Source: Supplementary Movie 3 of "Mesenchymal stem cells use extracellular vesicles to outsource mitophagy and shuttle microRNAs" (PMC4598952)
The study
The authors culture human bone marrow mesenchymal stem cells (MSCs), examine how they handle their mitochondria under oxidative stress, and test how MSCs and the vesicles they release affect macrophages, in culture and in mouse lung injury.

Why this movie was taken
It is part of the live imaging of MSCs cultured together with macrophages. Human MSCs were infected with baculoviruses encoding GFP targeted to mitochondria (green) and LC3 fused to RFP (red, a marker of phagosomes/autophagosomes). The macrophages were not given these labels and are seen only in the grey transmitted-light (DIC) image. The paper used human or mouse macrophages; which were used here is not stated. Single panel, DIC with fluorescence overlay. The printed clock runs from about 51 s to 54,095 s (about 15 h) over 145 frames, on average about 6 min apart; a related figure shows 5 min intervals. No scale bar is visible in the frames supplied.

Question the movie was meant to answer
How do macrophages behave around a human MSC over time, and does anything change in the MSC's labelled mitochondria and LC3 vesicles?

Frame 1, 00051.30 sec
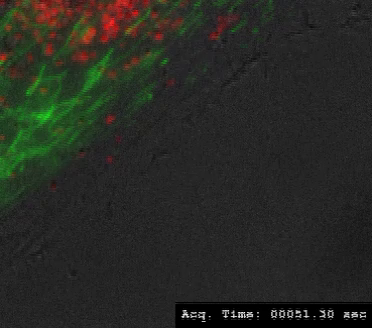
A spread human MSC is sharing its culture with macrophages, and only the MSC carries labels. Its mitochondria carry GFP. LC3-RFP normally becomes visible as puncta when LC3 is attached to autophagosome or phagosome membranes; because RFP tolerates acid, puncta can also be autolysosomes, and overexpressed LC3 can sometimes aggregate. In many cells, damaged mitochondria are enclosed in such vesicles and degraded in lysosomes. The experiment asks whether an MSC under oxidative stress also moves this material toward its surface, and what macrophages do when they meet it.

At the start the MSC looks well attached and intact. Its mitochondria are mostly long threads and bundles running parallel to the cell's edge, as expected where microtubules guide them along a stretched cell, and they show no widespread fragmentation. LC3 vesicles are already abundant, so their formation was under way before filming. They crowd the cell interior, probably near the nucleus, while a few lie singly beyond most of the mitochondria. Faint DIC texture and edge lines continue past both labels, so the MSC probably spreads a thin, organelle-poor lamella there. Most LC3 vesicles are separate from the mitochondria; the few overlaps could be enclosed mitochondria or simply organelles stacked in depth. No macrophage can be recognised yet, giving a baseline before visible contact.

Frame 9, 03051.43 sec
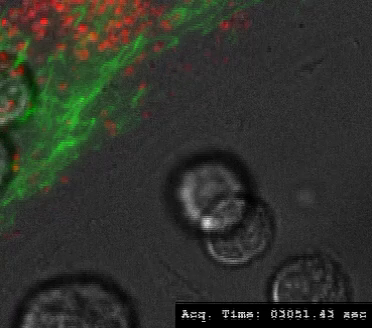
Macrophages have now reached the MSC and are in the earliest stage of adhesion. The round, unlabelled, granular cells are presumably the macrophages. Two lay over the MSC by about 350 s, and several more were beside it by about 650 s. Arriving this suddenly, without visible crawling, suggests they settled from suspension rather than being drawn in by the MSC. They remain rounded, so firm spreading has not begun. Two that landed together, clearly outside the MSC's edge, tumble over one another until one sits on top of the other, and they end closer to the MSC; loosely attached cells could drift this way, so this is not yet evidence of chemotaxis.

The MSC's own edge shows briefly in DIC, most clearly at about 650 s, as a dark line beyond both labels, probably a fold or ruffle of a thin lamella. The MSC shows no obvious stress response to contact: its mitochondria remain threadlike while their bundles rearrange, and LC3 vesicles stay abundant, with single ones changing position beyond the mitochondria. LC3 and mitochondrial signals overlying the two contacting macrophages probably come from the MSC beneath them; overlap in projection cannot show uptake.

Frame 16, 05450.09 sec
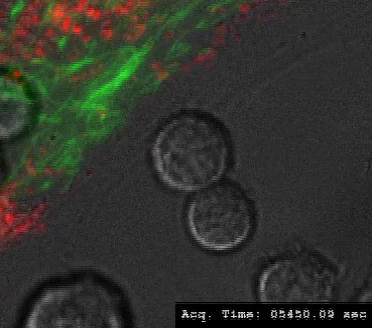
An LC3-rich region of the MSC appears on its lower side. From about 4,550 s a dense patch of vesicles builds up where earlier there were only isolated puncta, and it keeps growing to the end of the interval. It enters from the edge of the view and contains few visible mitochondria, so it is not evidence of mitochondrial export. Outward vesicle transport would explain it, but so could a vesicle-rich part of the MSC, or a second labelled cell, moving into view. A thin DIC edge lies outside the labels, so most of these organelles stop short of the MSC's true margin. Meanwhile the mitochondria gather into a thicker bundle without general fragmentation, probably as the cell's cytoskeleton rearranges.

The macrophages are settling but have not flattened. In the free pair, the upper cell slides off its partner between about 3,650 and 3,950 s, and by about 4,550 s the MSC's DIC edge runs up to it. It therefore rests on or against the MSC's lamella, well beyond the labelled organelles, which fits settling and drift as well as attraction. Two other macrophages push out irregular surface projections, some transient, suggesting active actin at their edges. No transfer of label into a macrophage is evident.

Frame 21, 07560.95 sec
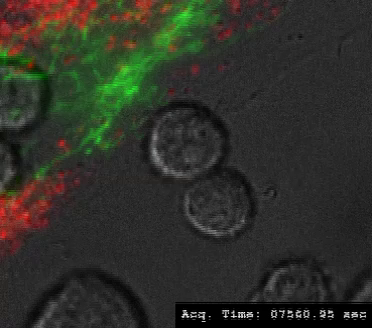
The MSC is separating its organelles further. Mitochondria clear from much of the area beside the contacting macrophages and draw into a denser bundle along the cell, whose lower end thins from a broad fan to a narrow strand. The cleared area keeps only a faint, even mitochondrial haze, so it may be the nucleus moving into view; the strand stays threadlike, so rearrangement along the cytoskeleton or a change in cell shape explains this better than fragmentation. The LC3 patch meanwhile spreads along the cell. The strand now reaches it, which slightly favours a vesicle-rich region of the same MSC over a second cell, though overlap remains possible. The patch itself still holds few mitochondria, so export is not shown.

The paired macrophages stay rounded and attached to each other, with almost no net approach, the upper one still at the MSC's DIC edge. A few LC3 puncta lie between the mitochondria and this cell, within the MSC's thin margin. The ruffled macrophage keeps reshaping its projections, while the largest becomes less evenly round, perhaps beginning to spread. Mitochondrial signal brightens at the rim of a contacting macrophage, but underlying MSC mitochondria could explain this without uptake.

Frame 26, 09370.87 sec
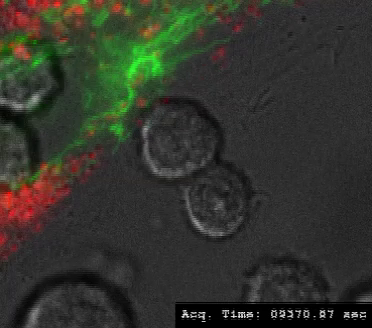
The MSC is pulling its mitochondria into a compact focus. Between about 8,160 and 9,070 s the broad bundle condenses beside the upper free macrophage, then becomes a bent, bright cord. A thinner strand still runs to the LC3-rich margin, with threads intact, so retraction or cytoskeletal tension explains this better than fragmentation. LC3 vesicles now lie along the strand, and the two signals mingle where it enters the patch. This continuity strengthens the case that the patch belongs to this MSC, but mixing in projection does not establish that mitochondria are enclosed.

A few LC3 puncta now reach the MSC-facing rim of the upper free macrophage, which has barely moved. The MSC's thin margin probably touches or underlies it; none is clearly inside. The two contacting macrophages edge further over the MSC, mostly after about 8,460 s, either crawling or carried by its surface. The ruffled macrophage briefly becomes angular, then rounds up again, so its actin-driven protrusions have not yet produced stable spreading.

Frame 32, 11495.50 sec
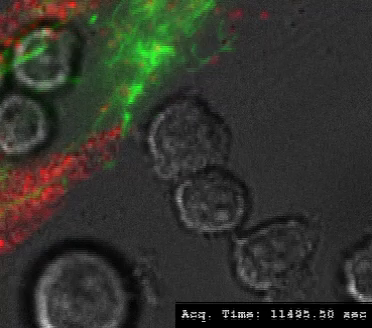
The macrophages have become more mobile. After about 10,800 s the ruffled macrophage advances, rounding and then elongating, until it touches the lower cell of the free pair. That pair stays nearly still, so field drift cannot explain the advance, and this is the clearest crawling so far. Its first contact is another macrophage, so attraction to the MSC is not shown. The upper free macrophage now has a lower-contrast, irregular edge, perhaps beginning to flatten.

The MSC loosens its compact mitochondrial cord into a broader network, so the condensation was reversible, as cytoskeletal remodelling would allow. Meanwhile the LC3-rich zone extends along the margin to the network's tip. A few short mitochondrial pieces appear at its outer edge from about 10,800 s, from local fission or threads leaving focus; none is clearly released.

Both contacting macrophages move further over the MSC. A mitochondrial rod persists across the upper one, possibly internalised but equally explained by MSC mitochondria beneath. The LC3 puncta disappear from the free macrophage's rim without appearing inside, giving no support for uptake there.

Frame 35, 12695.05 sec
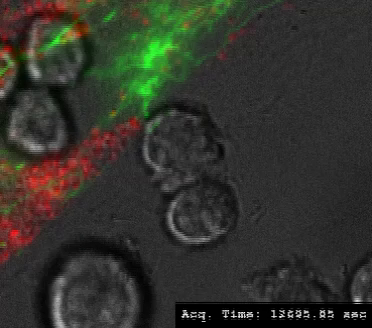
The MSC moves its labelled organelles out to the upper free macrophage, and this brings the first candidate for mitochondrial transfer. A short mitochondrial piece at the outer side of the LC3-rich zone appears detached by about 12,100 s, lies beside the macrophage around 12,400 s, and ends at its MSC-facing rim. It travels farther than the LC3 zone's own boundary, so the cell's shift cannot explain its whole path. Release and capture would fit, but the macrophage sits on or against the MSC's lamella, whose DIC edge runs up to it, so the piece is more simply explained as travelling inside that lamella; internalisation is not shown. It carries no obvious LC3.

The organelles come closer mainly because the LC3-rich tip advances within the MSC, while the macrophage edges slightly toward it and reshapes its surface. The ruffled macrophage detaches from its partner and crawls away from the MSC, flattening, so not every macrophage is approaching.

The rod over the upper contacting macrophage now extends beyond that cell's outline, favouring an MSC mitochondrion beneath it over uptake. The main mitochondrial network remains threadlike.

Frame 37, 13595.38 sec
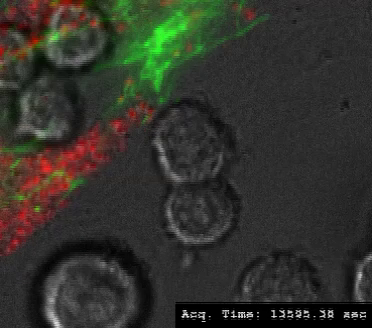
The first candidate for mitochondrial transfer now looks unsupported. The macrophage's rim loses its labelled piece, and a similar short piece lies between the rim and the LC3-rich tip, then among LC3 vesicles at that tip. If this is the same mitochondrion, it was probably moving within the MSC's thin lamella and has been drawn back; loss of focus remains possible, but no label persists inside the macrophage.

The MSC's network, LC3-rich tip and contacting macrophages all shift the same way while the lower free macrophage stays put, so the MSC's body is moving and probably carrying its passengers, although the upper one travels somewhat farther. The rod beneath that cell does not keep pace with it, again arguing against uptake. More mitochondrial pieces appear within the LC3 zone, mostly beside vesicles rather than clearly enclosed, while the main network stays threadlike.

The free pair smooths and rounds where the cells meet; the lower one extends and withdraws a point toward the MSC, and the ruffled macrophage rounds up, then broadens again, so adhesion remains unstable.

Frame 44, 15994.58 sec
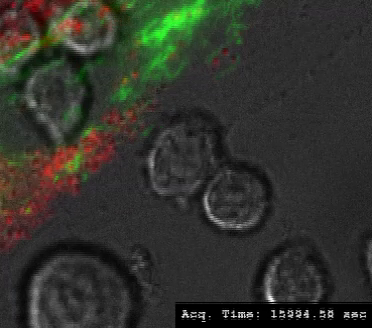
The MSC now interweaves mitochondria with its outlying LC3 vesicles. Mitochondrial threads lie through the LC3-rich band by about 14,100 s, and a denser mitochondrial cluster sits among the vesicles by the end, with some overlapping signal. This could bring mitochondria close enough to be enclosed, but intact threads mingling in a thin part of the cell would look the same. Above the free pair, LC3 puncta and short mitochondrial pieces spread outward from about 15,100 s. The MSC's DIC edge there lies roughly a macrophage diameter farther out, so organelles are moving into lamella that already exists, not into a newly extended edge.

The lower contacting macrophage polarises late, drawing into a teardrop whose tip touches the LC3-rich band. This fits crawling or probing of the MSC. Mitochondrial signal over its flank may lie beneath it, so uptake remains unproven.

The free pair pivots without separating, its lower cell swinging away from the MSC and the upper backing off slightly. A short mitochondrial piece remains beside the upper cell, probably within the lamella, so proximity has not produced clear capture. The ruffled macrophage again broadens, then rounds up.

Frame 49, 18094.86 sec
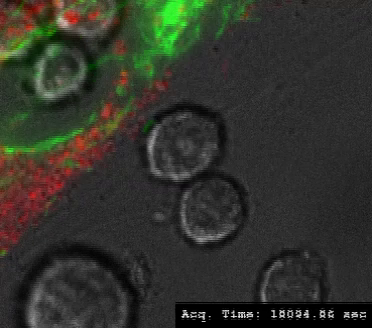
The MSC re-sorts its organelles around what is probably its nucleus. Mitochondria that had clustered among LC3 vesicles resolve into threads parallel to the edge by about 16,600 s, and by the end a long cable borders the inner side of the vesicle band, tracing the rounded lower border of an area almost free of organelles. Intact threads aligning along the nuclear border, probably on microtubules, now explain the earlier mixing better than enclosure, though some overlap persists. Above the free pair most puncta withdraw, but the MSC's DIC edge stays almost in place, so organelles are leaving the lamella rather than the cell retracting.

The teardrop macrophage had withdrawn its tip by 16,600 s, then rounds up and moves back from the LC3 band, so it was probing rather than stably attached. Its flank signal does not persist; faint mitochondrial signal over its upper part could again lie beneath.

The upper free macrophage repeatedly ruffles and rounds up over the MSC's outer margin. A short mitochondrial piece returns to its rim, without appearing inside. The ruffled macrophage flattens, approaches the pair's lower cell, then rounds and retreats.

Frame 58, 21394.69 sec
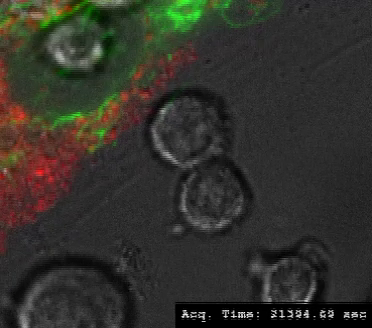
The MSC widens its LC3-rich zone at the lower end. The inner mitochondrial boundary moves away from the margin farther than the zone's outer limit withdraws, and vesicles fill the space. Up to about 20,200 s the long cable still lines the band; by 21,100 s it has shortened and bent into wavy threads entering the vesicle band. Slackening tension or loss of microtubule alignment would explain this. Local fission is possible, but threads persist and enclosure remains unproven. LC3 vesicles also extend up the band past the upper free macrophage, and a thin mitochondrial loop appears beyond the main network there at the end. Both stay inside the MSC's DIC edge, so organelles are entering the existing lamella; fine straight DIC lines through it are probably stress fibres or folds.

The short mitochondrial piece briefly overlaps the upper macrophage's edge, then lies outside it again; movement within lamella under or beside that cell explains this without capture. The macrophage ruffles and rounds while staying paired. The teardrop macrophage turns angular, tapers and rounds again, travelling in the same direction as the MSC's mitochondria; mitochondrial signal ends mostly around its rim. The ruffled macrophage cycles between spreading and rounding, ending with lobed protrusions.

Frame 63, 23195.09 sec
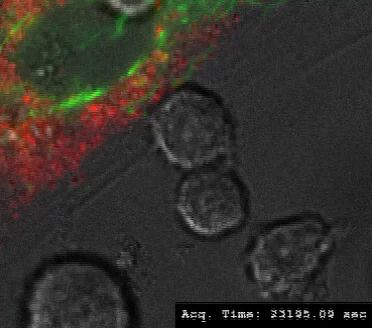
The MSC draws its LC3-rich zone back from its lower end while extending LC3 vesicles upward along the band. Most of the withdrawal occurs between about 22,000 and 22,600 s. The DIC edge outside the zone withdraws less, so much of the change is organelles leaving a wider lamella. Straight DIC lines in this organelle-poor margin become sharper and run up to the upper free macrophage, probably actin bundles under tension. The wavy mitochondria in the vesicle band give way to short pieces, while a bright cable re-forms along the band's inner side, probably as tension or microtubule alignment returns. Widespread fragmentation or enclosure is still not evident.

The teardrop macrophage travels toward the upper MSC, uncovering a smooth oval that organelles mostly skirt, most likely the MSC nucleus.

The upper free macrophage backs off slightly, then the advancing LC3 band meets it again; LC3 puncta and a mitochondrial thread reach its rim, with none clearly inside. The ruffled macrophage withdraws its lobes, rounds up, then spreads broadly toward the pair.

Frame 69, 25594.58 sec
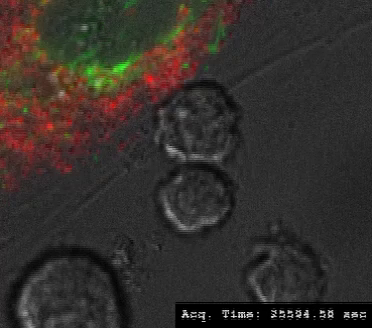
The MSC is shifting its nucleus away from its lower end, probably pulled through cytoskeletal links as the cell moves. The smooth oval and the granules inside it travel together, supporting its identity as the nucleus, while the free pair barely follows. The mitochondrial cable along its lower side splits into shorter threads by about 24,100 s and is a compact cluster by the end. Bundling, bending or local fission could explain this; general fragmentation is not evident. LC3 vesicles fill the widened space behind the nucleus, although the lower limit of the LC3 zone withdraws.

Sparse LC3 puncta and a mitochondrial speck now lie beyond the main band. The MSC's DIC edge lies farther out and hardly moves there, so these organelles remain within its thin lamella. The upper free macrophage sits across this edge line, which is visible on both sides of it.

The contacting macrophage leaves view over the upper MSC. The free pair stays joined, the upper cell ruffling on the MSC's margin without clear internal label. The ruffled macrophage retreats, rounds and spreads again.

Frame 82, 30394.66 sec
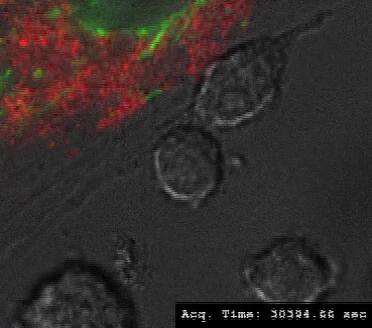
The upper free macrophage now becomes clearly polarised. From about 27,700 s it draws out a thin projection that lengthens into a long process by about 29,500 s and persists, unlike its earlier ruffles. The process follows the faint DIC line of the MSC's edge, on which the cell was already resting, so it may be crawling with that edge as a guide, or an adhesion there may be pulling it out as the MSC withdraws. Its lower partner stays round but shifts until it touches the MSC's edge, while the largest macrophage roughens and turns angular from about 28,600 s, probably activating its surface actin.

The MSC continues carrying its nucleus away, and LC3 vesicles withdraw further from its lower lamella, whose DIC edge barely moves. The compact mitochondrial cluster resolves into a straight bundle beside the nucleus, and long, briefly branched threads cross the LC3 zone, arguing against lasting fragmentation. A few rounded mitochondrial bodies lie among the vesicles, some overlapping LC3; these could be enclosed mitochondria, but overlap in projection cannot show that. Despite sustained contact, no macrophage shows clear internal label.

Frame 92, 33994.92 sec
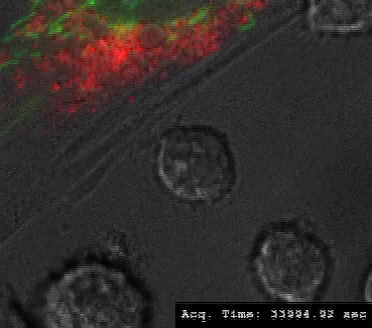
The upper free macrophage now crawls along the MSC's edge in the direction its process had pointed. It separates from its partner by about 32,200 s, shortens the process as its body advances, and is partly out of view by the end. It travels about one cell diameter in 2,100 s, far more than the DIC edge shifts, so directed crawling, perhaps guided by the MSC edge, fits better than being pulled by a withdrawing MSC. It shows no clear internal label as it leaves. The partner keeps touching the MSC edge while briefly extending a tail away from it, bridges to it by ruffles around 33,000 s, then rounds up and loosens its contact.

The MSC gathers LC3 vesicles into a dense cluster near the nucleus from about 32,200 s, clearing them from its lamella while the outer edge stays nearly fixed. Inward transport along microtubules is the likeliest cause: in other cells, lysosomes collect beside the nucleus by dynein (PMC8938454), although local cell thickening could add to it. A round body about a quarter of a macrophage wide stays beside the nucleus, probably a vacuole. The rounded mitochondrial body noted among the vesicles does not persist, while short threads remain, weakening the case for enclosure there.

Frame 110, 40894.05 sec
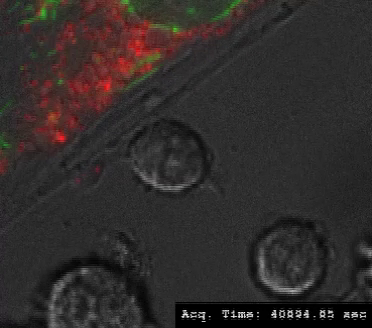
The remaining free macrophage re-establishes firm contact with the MSC's outer edge. It approaches again mostly by about 37,600 s, tapering toward that edge with thin tethers at its rear that look like retraction fibres, then ends rounder but still in contact. The neighbouring macrophage barely moves, so crawling explains this better than drift, although attraction to the MSC remains unproven. The upper macrophage has left by about 36,400 s.

The MSC reverses its earlier gathering of LC3 vesicles: the dense cluster beside the nucleus loosens and vesicles spread down the cell, largely stopping at the DIC lines, perhaps a fold or actin cables that restrict organelles. A few LC3 puncta lie beyond them, first visible at about 34,600 s and recurring afterwards, in a small lobe near the macrophage, probably still part of the MSC; none is clearly released or internalised. Mitochondrial threads align along the inner side of the lines by the end. Brief overlaps with LC3 recur among the lower vesicles, so enclosure remains possible. A small unlabelled body beside the macrophage lies over the MSC edge at the end; its origin is unclear.

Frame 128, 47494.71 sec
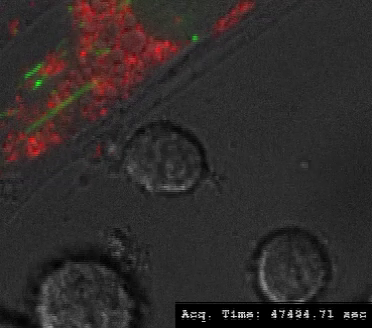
The MSC packs LC3 vesicles densely around the lower side of its nucleus, while mitochondria thin out there until only a bright piece remains near the nuclear edge. Sparse mitochondria instead collect along the inner side of the vesicle zone. A long thread crosses the vesicles by about 44,500 s, kinks, then straightens by the end, as expected if it moves with the cytoskeleton. Its LC3 overlap changes while the thread persists, so vesicles lying alongside it explain this better than enclosure. Some vesicles look ring-like, perhaps enlarged autolysosomes. DIC lines emerging on the far side suggest this part of the MSC is narrowing.

The contacting macrophage keeps its rear tethers and leans toward the MSC, most elongated around 46,500 s before partly rounding: sustained adhesion and probing rather than further crawling. The small LC3-containing lobe persists, with a punctum now near the macrophage's rim but still outside, so uptake is not shown. The unlabelled body moves off the MSC edge and around the macrophage, probably loosely attached. The other macrophages stay largely in place.

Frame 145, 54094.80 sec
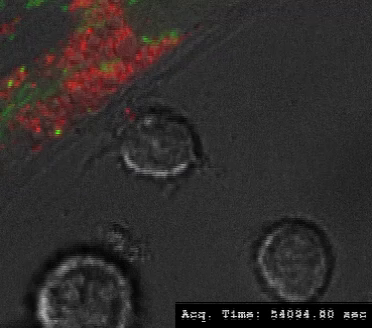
The contacting macrophage gives the movie's best candidate for uptake of MSC material. LC3 puncta first stay in the MSC's small outer lobe, then reach the macrophage's rim by about 52,600 s, overlie it, and end between the rim and the MSC edge. They move farther than the macrophage does, but along the MSC's edge rather than into the cell, so a thin MSC protrusion carrying them under or beside that rim is at least as likely as capture; none lies clearly inside. The unlabelled body travels along the rim and ends over the cell, either engulfed or stuck on top. Meanwhile the macrophage draws out a rear tail by 51,000 s, ruffles vigorously, then rounds up slightly nearer the MSC, consistent with active probing.

Within the MSC, long threads across the vesicle zone give way to short pieces, while kinked threads gather beside the nucleus. A rounded mitochondrial body, overlapping LC3, appears farther and farther from the nucleus with brief reversals, ending near the LC3 zone's lower limit. If it is one organelle, this fits bidirectional transport of an enclosed mitochondrion with net movement outward, but neither its identity nor enclosure is certain. No mitochondrial label has clearly entered a macrophage by the movie's end.

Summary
An MSC arranges its mitochondria and LC3 vesicles through its cytoskeleton, probably along microtubules, while macrophages settle on and probe its thin margin. LC3 vesicles were abundant from the start (51 s), before any macrophage was visible. Macrophages appeared suddenly between about 350 and 650 s, probably settling from suspension. The MSC's lamella extends well beyond its labelled organelles, and by about 4,550 s its edge reached the upper free macrophage, so contact began long before organelles arrived there. From about 4,550 s an LC3-rich zone came into view. Mitochondria condensed reversibly by 9,371 s, then bordered that zone or crossed it as threads. The MSC carried its nucleus away from this region from about 22,000 to 30,000 s; LC3 vesicles gathered beside it by about 34,000 s and spread out again by about 41,000 s. Late on, short mitochondrial pieces became more common in the vesicle zone. Most macrophages cycled between ruffling and rounding without stable spreading. One polarised from about 27,700 s and crawled along the MSC edge, leaving by about 36,400 s; its partner touched that edge by about 30,400 s and re-established contact by about 37,600 s. LC3 puncta reached its rim by about 52,600 s.

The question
The movie answers it partly. It clearly shows macrophages touching, probing and crawling along the MSC (30,395 and 54,095 s), but not consistent attraction: some stayed put or retreated, and settling explains early proximity. It also clearly shows mitochondria and LC3 vesicles redistributing (compare 51, 9,371, 18,095 and 54,095 s). Nothing here makes the macrophages the cause: in the paper's Supplementary Movie 1, with no macrophage in view, mitochondria and LC3 vesicles also gather at the MSC's edge, although that is another cell and not a matched control. Transfer is unresolved. A mitochondrial piece touched a macrophage's rim (18,095 s) without persisting inside, and LC3 puncta ended beside another's rim (54,095 s); MSC lamella under or beside the macrophage explains both. No macrophage leaves carrying evident label. Mitochondrial enclosure in LC3 vesicles is possible but unproven.

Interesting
First, LC3 vesicles withdrew from the lower lamella about four times as far as its outer edge did (about 15,700 to 34,900 s), and later mostly stopped at DIC lines inside that edge (54,095 s). Lysosomes in other cells move between the nucleus and the periphery on microtubules (PMC8938454), and actin cables or a fold may exclude organelles from the outer lamella. The boundary is clear, its nature a guess; live actin and membrane labels, with gentle actin disruption, would test it.

Second, a macrophage extended a long process along the MSC's edge, then crawled that way (from about 27,700 s). The edge may guide migration by adhesion or topography. I am fairly sure of the crawling, but guidance rests on one cell. Tracking many macrophages beside MSCs and along inert ridges, with integrins blocked or not, would separate these explanations.

Third, the puncta at the last macrophage's rim carry LC3 but no evident mitochondrial signal. MSCs might offer LC3 material separately from mitochondria, or the mitochondrial GFP may be too weak in acid; the authors raised GFP in Supplementary Movie 5 to follow mitochondria inside acidic macrophages. Confidence is low; labelled macrophage membranes, confocal stacks and an acid-tolerant mitochondrial marker would test it.

